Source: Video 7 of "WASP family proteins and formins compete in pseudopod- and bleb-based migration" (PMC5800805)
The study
The authors make Dictyostelium discoideum cells lacking one or more actin regulators: SCAR/WAVE and WASP, which activate the Arp2/3 complex, and the formin dDia2. SCAR is under a doxycycline-controlled promoter and is shut off by removing the drug. They examine how the cells protrude and move.

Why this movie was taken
It looks at where myosin II lies in scar/wasp/ddia2 triple mutants. By the matching figure, green is GFP-myosin II heavy chain and red is RFP-LifeAct, which labels F-actin; yellow is overlap. Live confocal imaging, 20 frames, two panels side by side. The panels are unlabelled: the right one is probably the triple mutant and the left a comparison cell, but which panel is which, and the genotype of the left cell, are not certain. The white bars carry no value and differ in length, so the panels may be at different magnifications; the matching figure gives 5 µm. Frame interval not stated.

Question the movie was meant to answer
Where are myosin II and F-actin in these cells over time, and how does myosin II position relate to any protrusions and movement?

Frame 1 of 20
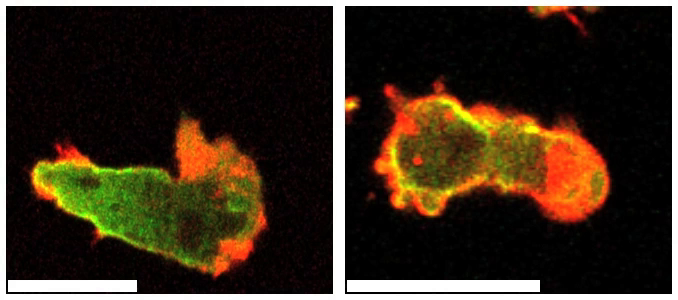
A Dictyostelium cell moves by pushing out its front and squeezing its rear. In normal cells, SCAR/WAVE drives Arp2/3 to build branched actin that expands pseudopods, and formins such as dDia2 elongate unbranched filaments. Myosin II filaments pull on cortical actin at the rear and flanks, which retracts the tail and raises the pressure that can detach membrane from cortex as a bleb. The movie asks where contraction is placed when SCAR, WASP and dDia2 are all missing, and whether that still permits protrusion.

Both cells already separate the two systems. The left-panel cell, of uncertain genotype, concentrates F-actin in ragged, sheet-like projections at its broad end, while myosin II lines the flanks and narrow end and also fills the cytoplasm. The right-panel cell, probably the triple mutant, has one lobe packed with dense F-actin and without a strong myosin II band around its tip; the myosin signal there is about as bright as in the cytoplasm, and some of it may be spill-over from the intense LifeAct. Its other lobe and waist carry myosin II together with F-actin in the cortex, strongest along one side of the waist, so contraction is probably pinching there. Small F-actin-rich bumps and short projections surround that body; some may be blebs that have rebuilt a cortex. A single frame cannot show whether either actin-rich end is advancing.

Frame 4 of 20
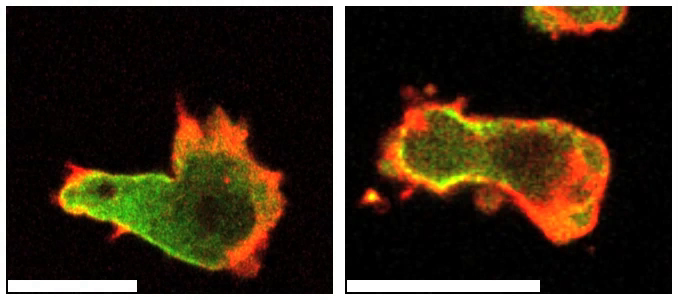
Both cells are now clearly polarized, with contraction behind and actin assembly ahead. The left cell draws in its narrow, myosin-lined tail while its F-actin-rich end spreads into several pointed projections and edges forward, so that end is its front.

In the right cell, the rear lobe shrinks while the F-actin-rich lobe widens obliquely to one side; its original leading edge hardly advances. Myosin II stays in the cortex of the rear lobe and on both sides of the waist, and forms no comparable band around the tip of the leading lobe. A zone low in myosin, probably the nucleus, passes from the rear lobe through the waist into the front, suggesting that rear contraction squeezes the cell body forward. The dense F-actin keeps a sharp inner border through frame 3, then recedes from the middle of that lobe as cytoplasm enters, leaving actin mostly along its outer side.

The contracting rear also blebs. The rounded bump under the rear lobe collapses into a myosin-lined corner, as a retracting bleb would, while a larger one swells outside the myosin-lined rear end by frame 2 and flattens by frame 4. A new rounded bump beside the waist by frame 4 is probably another bleb.

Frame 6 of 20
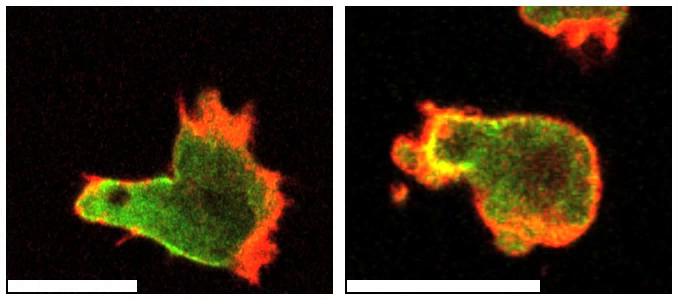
The right cell is emptying its rear into its front, with contraction now gathered at the shrinking rear lobe. Myosin II and F-actin overlap there in a thickened crescent, strongest along the end and the side facing the waist. The surface outside it is crumpled into F-actin-rich folds and a small rounded bulge, probably membrane left over as the lobe shrinks, or a bleb.

Beside the waist, the bump behaves as a bleb should. It enlarges into a cytoplasm-filled pocket with F-actin both around its outside and across its base, then the basal actin disappears and the pocket joins the cell body. This fits rebuilding of a new cortex while the old one dissolves, and it widens the front lobe. Another small rounded bump then appears at the lobe's lower margin, while myosin II shows no comparable cortical band there.

The left cell keeps drawing in its myosin-lined tail, carrying a dark vacuole forward, while its F-actin-rich projections lengthen and broaden at the front.

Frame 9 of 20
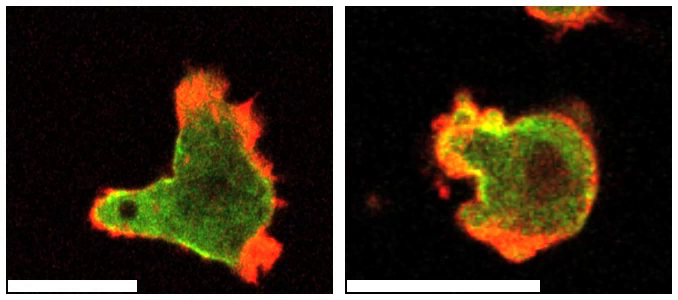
The right cell keeps contracting its rear, and that lobe shortens toward the body. Several small rounded bulges with F-actin rims sit outside the myosin-rich crescent. They appear one after another around the lobe, as blebs would if contraction raised local pressure, although folding of excess membrane could also contribute. As the lobe shrinks, the crescent becomes less continuous, and myosin II is strongest at the two corners of the waist.

A new pocket swells from the lower flank by frame 8, with cytoplasm inside a thin F-actin rim. Beside it the flank becomes a deep notch, and a myosin II band is clear along its concave cortex by frame 9, so contraction there probably pulls the membrane inward. The earlier bump on the lower margin fills with F-actin and gains no myosin II band. On the far shoulder a faint bulge appears outside the F-actin cortex in frame 8 and is larger in frame 9, probably a new bleb partly out of focus.

The left cell starts to turn. It retracts and rounds its tail, and F-actin thins along the middle of its front, where myosin II now lines the edge. This leaves two separate actin-rich projections, and the cell body begins to follow the upper one as it advances.

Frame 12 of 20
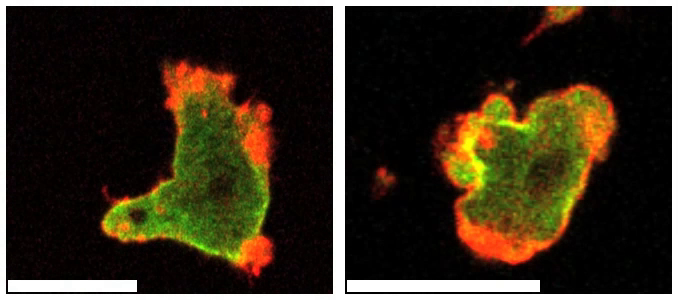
The right cell sends out blebs both behind its contracting rear and on the far side. The rear lobe is largely drawn into the body, and its myosin II condenses with F-actin into a bent cortical band. By frame 12, two rounded pockets sit outside that band, with F-actin rims and no myosin II band in the rims, although their cytoplasm holds more myosin than the body does. Myosin-rich cortex remains across their bases, as expected if membrane lifted off the contractile cortex and a new actin cortex formed beneath it.

At the opposite shoulder, the faint bulge expands in frame 10, forms small F-actin-rimmed pockets by frame 11, and becomes one broad lobe by frame 12. Successive blebs have probably merged, and contraction pressure would explain them. Myosin II strengthens along the straightening flank below it, while the dense F-actin cap on the lower margin gains no myosin band and hardly advances.

The left cell now heads the way of its upper projection, roughly at right angles to its first course. That actin front broadens and advances, a side projection swells and the lower projection shrinks. The tail shortens, leaving a thin actin-rich strand; the vacuole in it, which enlarged up to about frame 9, is still nearly full-sized.

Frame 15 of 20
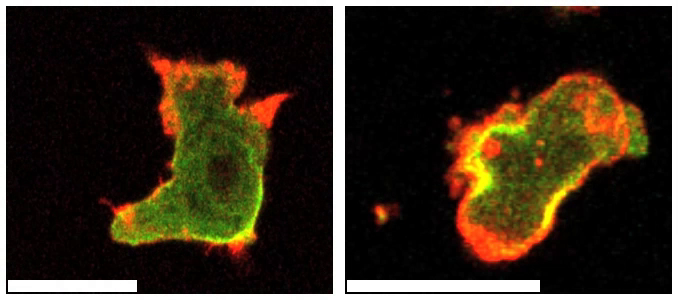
The right cell now has its working front at the shoulder, and blebs rather than the actin-rich lower cap carry it forward. Small cytoplasm-filled pockets lift from the shoulder margin by frame 13, gain F-actin rims and merge into a smoother edge by frame 14. Behind them the shoulder lobe fills with a dense F-actin patch by frame 13, much like the one in the first front, and this breaks up by frame 15. A new pocket with very little F-actin at its own edge then sits outside a continuous F-actin arc, the state expected when membrane has just detached and the old cortex remains beneath.

Contraction surrounds the body behind this front. Myosin II and F-actin condense along the flank as it becomes concave, and the rear pockets collapse into folds outside the myosin-rich crescent. The probable nucleus shifts toward the shoulder, consistent with pressure-driven flow. The lower cap still lacks a myosin II band and barely moves.

The left cell sharpens its side projection into an F-actin-rich point, while its lower projection collapses to short spikes beside a myosin-lined corner. Its tail vacuole disappears between frames 12 and 13. It may have emptied, as a contractile vacuole does; such vacuoles lie at the rear of migrating Dictyostelium (PMC9344532). Leaving the focal plane would look the same.

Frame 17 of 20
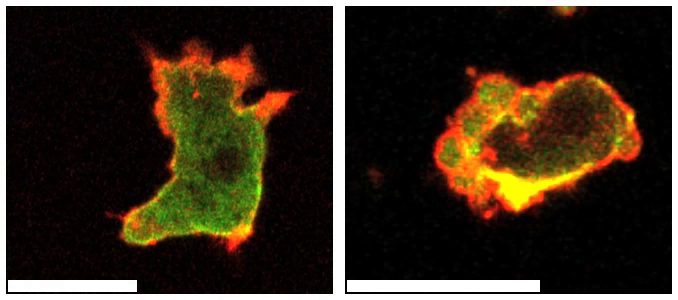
The right cell turns its former leading lobe into a contractile rear. Through frame 15 that lobe carried the dense F-actin cap without a myosin band. By frame 16 the flank's myosin II band reaches into it as the lobe narrows, and by frame 17 it has collapsed into a compact wedge where myosin II and F-actin overlap strongly. Myosin II signal in the body falls by about a third as the wedge forms, while LifeAct in the same region stays level. Recruitment from the cytoplasm to the cortex is therefore likely, and dimming alone does not explain the change, though the nucleus entering the plane could contribute. A large actin-rich cap therefore did not sustain a front.

Blebbing intensifies along the neighbouring old rear, where a cluster of rounded, cytoplasm-filled pockets with F-actin rims replaces the folds, as high local pressure would produce. At the shoulder, the bare pocket gains an F-actin rim by frame 16, then shrinks without advancing further.

The left cell pushes new F-actin projections from the top of its leading end, where no myosin II band had formed. The side that lost its F-actin earlier stays myosin-lined and does not protrude, and myosin II also brightens in the cleft beside the side projection. The tail draws in slightly.

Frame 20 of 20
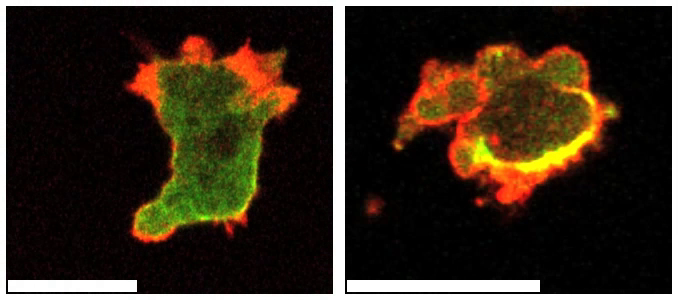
The right cell has reversed its original course: its former shoulder front is now part of the contractile rear, and blebs push out on the opposite side of the body. Relative to the shoulder-led phase this is a turn of rather more than a right angle. The myosin-rich wedge spreads into a thick crescent of overlapping myosin II and F-actin, which reaches around the shoulder by frame 19. Folds rich in F-actin but poor in myosin lie outside it, probably surplus membrane and cortex left as the rear draws in.

Across the body, large rounded blebs swell by frame 18, and another appears farther along that margin by frame 19. They have F-actin rims, and their cytoplasm shows roughly twice the myosin II signal of the body interior, perhaps because they filled with cytoplasm less depleted by the crescent or because the nucleus occupies much of the body in this plane. By frame 20 the middle one opens broadly into the body, while an actin–myosin arc remains across part of its neighbour's base, so old cortex is probably dissolving unevenly. A multi-pocketed lobe also extends from the old rear. Contraction pressure can plausibly make such protrusions, but their direction is unstable.

The left cell closes the cleft between two actin-rich projections, broadening its front, and rounds up its shortening, myosin-lined tail.

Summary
A Dictyostelium cell moves by coupling protrusion at one end to myosin II contraction elsewhere. The left cell keeps this division while it steers. F-actin-rich projections lead throughout, but from about frame 6 to 12 the cell turns by nearly a right angle. One projection takes over, another collapses, and myosin II lines the side that lost its F-actin. The myosin-lined tail shortens throughout and rounds up by frame 20.

The right cell, probably the triple mutant, protrudes mainly through bleb-like pockets. From frames 1 to 6 it squeezes its rear lobe through a myosin-lined waist into the front, while a bleb swells off the rear and a bump beside the waist swells and joins the body. A bulge appears at the opposite shoulder in frame 8 and is a broad lobe by frame 12, when the rear is largely drawn in and pockets sit outside its bent myosin band. At frame 15 a pocket with little rim F-actin lies outside an F-actin arc there, as expected for newly detached membrane. In frames 16 to 17 the actin-capped former front collapses into a myosin-rich wedge. By frame 20 a thick actin–myosin crescent includes the shoulder, and large blebs bulge from the opposite side.

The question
The movie answers this partly. In the right cell, myosin II overlaps F-actin in cortex that is shrinking or becoming concave (frames 6, 12, 15, 20). It forms no band in bleb rims, or in the actin cap until that cap collapses; the myosin signal in the cap is about as bright as in cytoplasm. Blebs form beside or outside the myosin-rich cortex (frames 6, 12) and opposite it (frame 20), so contraction probably drives them by pressure. The cell reverses its course, and its net displacement is only about 40% of its path, against about 80% for the left cell. In the left cell, myosin II lines the flanks and tail while F-actin fills the front. Uncertain genotypes, one main cell per panel, one optical plane and no myosin perturbation leave causality and mutant specificity open.

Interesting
1. The right cell keeps a dense F-actin cap that barely advances, then becomes contractile (frames 12–20). If this is the triple mutant, other formins may build it as cross-linked cortex rather than as pushing actin. ForA is one candidate: it builds rear cortex in Dictyostelium and moves to the new rear when cells repolarize (PMC4598863). The sequence is clear, the source a guess. Test by removing other formins and photobleaching LifeAct and actin in the cap.

2. Myosin-rich cortex persists beneath some pockets (frames 12, 20), while the base of a neighbouring bleb opens. Myosin may stabilise old cortex, or simply mark where it has not yet dissolved. In Dictyostelium blebbing under agarose, myosin instead accumulates in the old cortex as it degrades, and may help rupture it (PMC9037949). Confidence is moderate. Test with a membrane marker, fast volume imaging and acute myosin inhibition.

3. The late blebs hold cytoplasm with about twice the myosin II signal of the body interior (frames 18–20), while the body signal has fallen and LifeAct there has not. The crescent may have drained the body while the blebs kept their share, or the nucleus may fill the plane. The difference is clear, its cause uncertain. Test with a nuclear marker, an inert cytoplasmic dye and volume imaging.

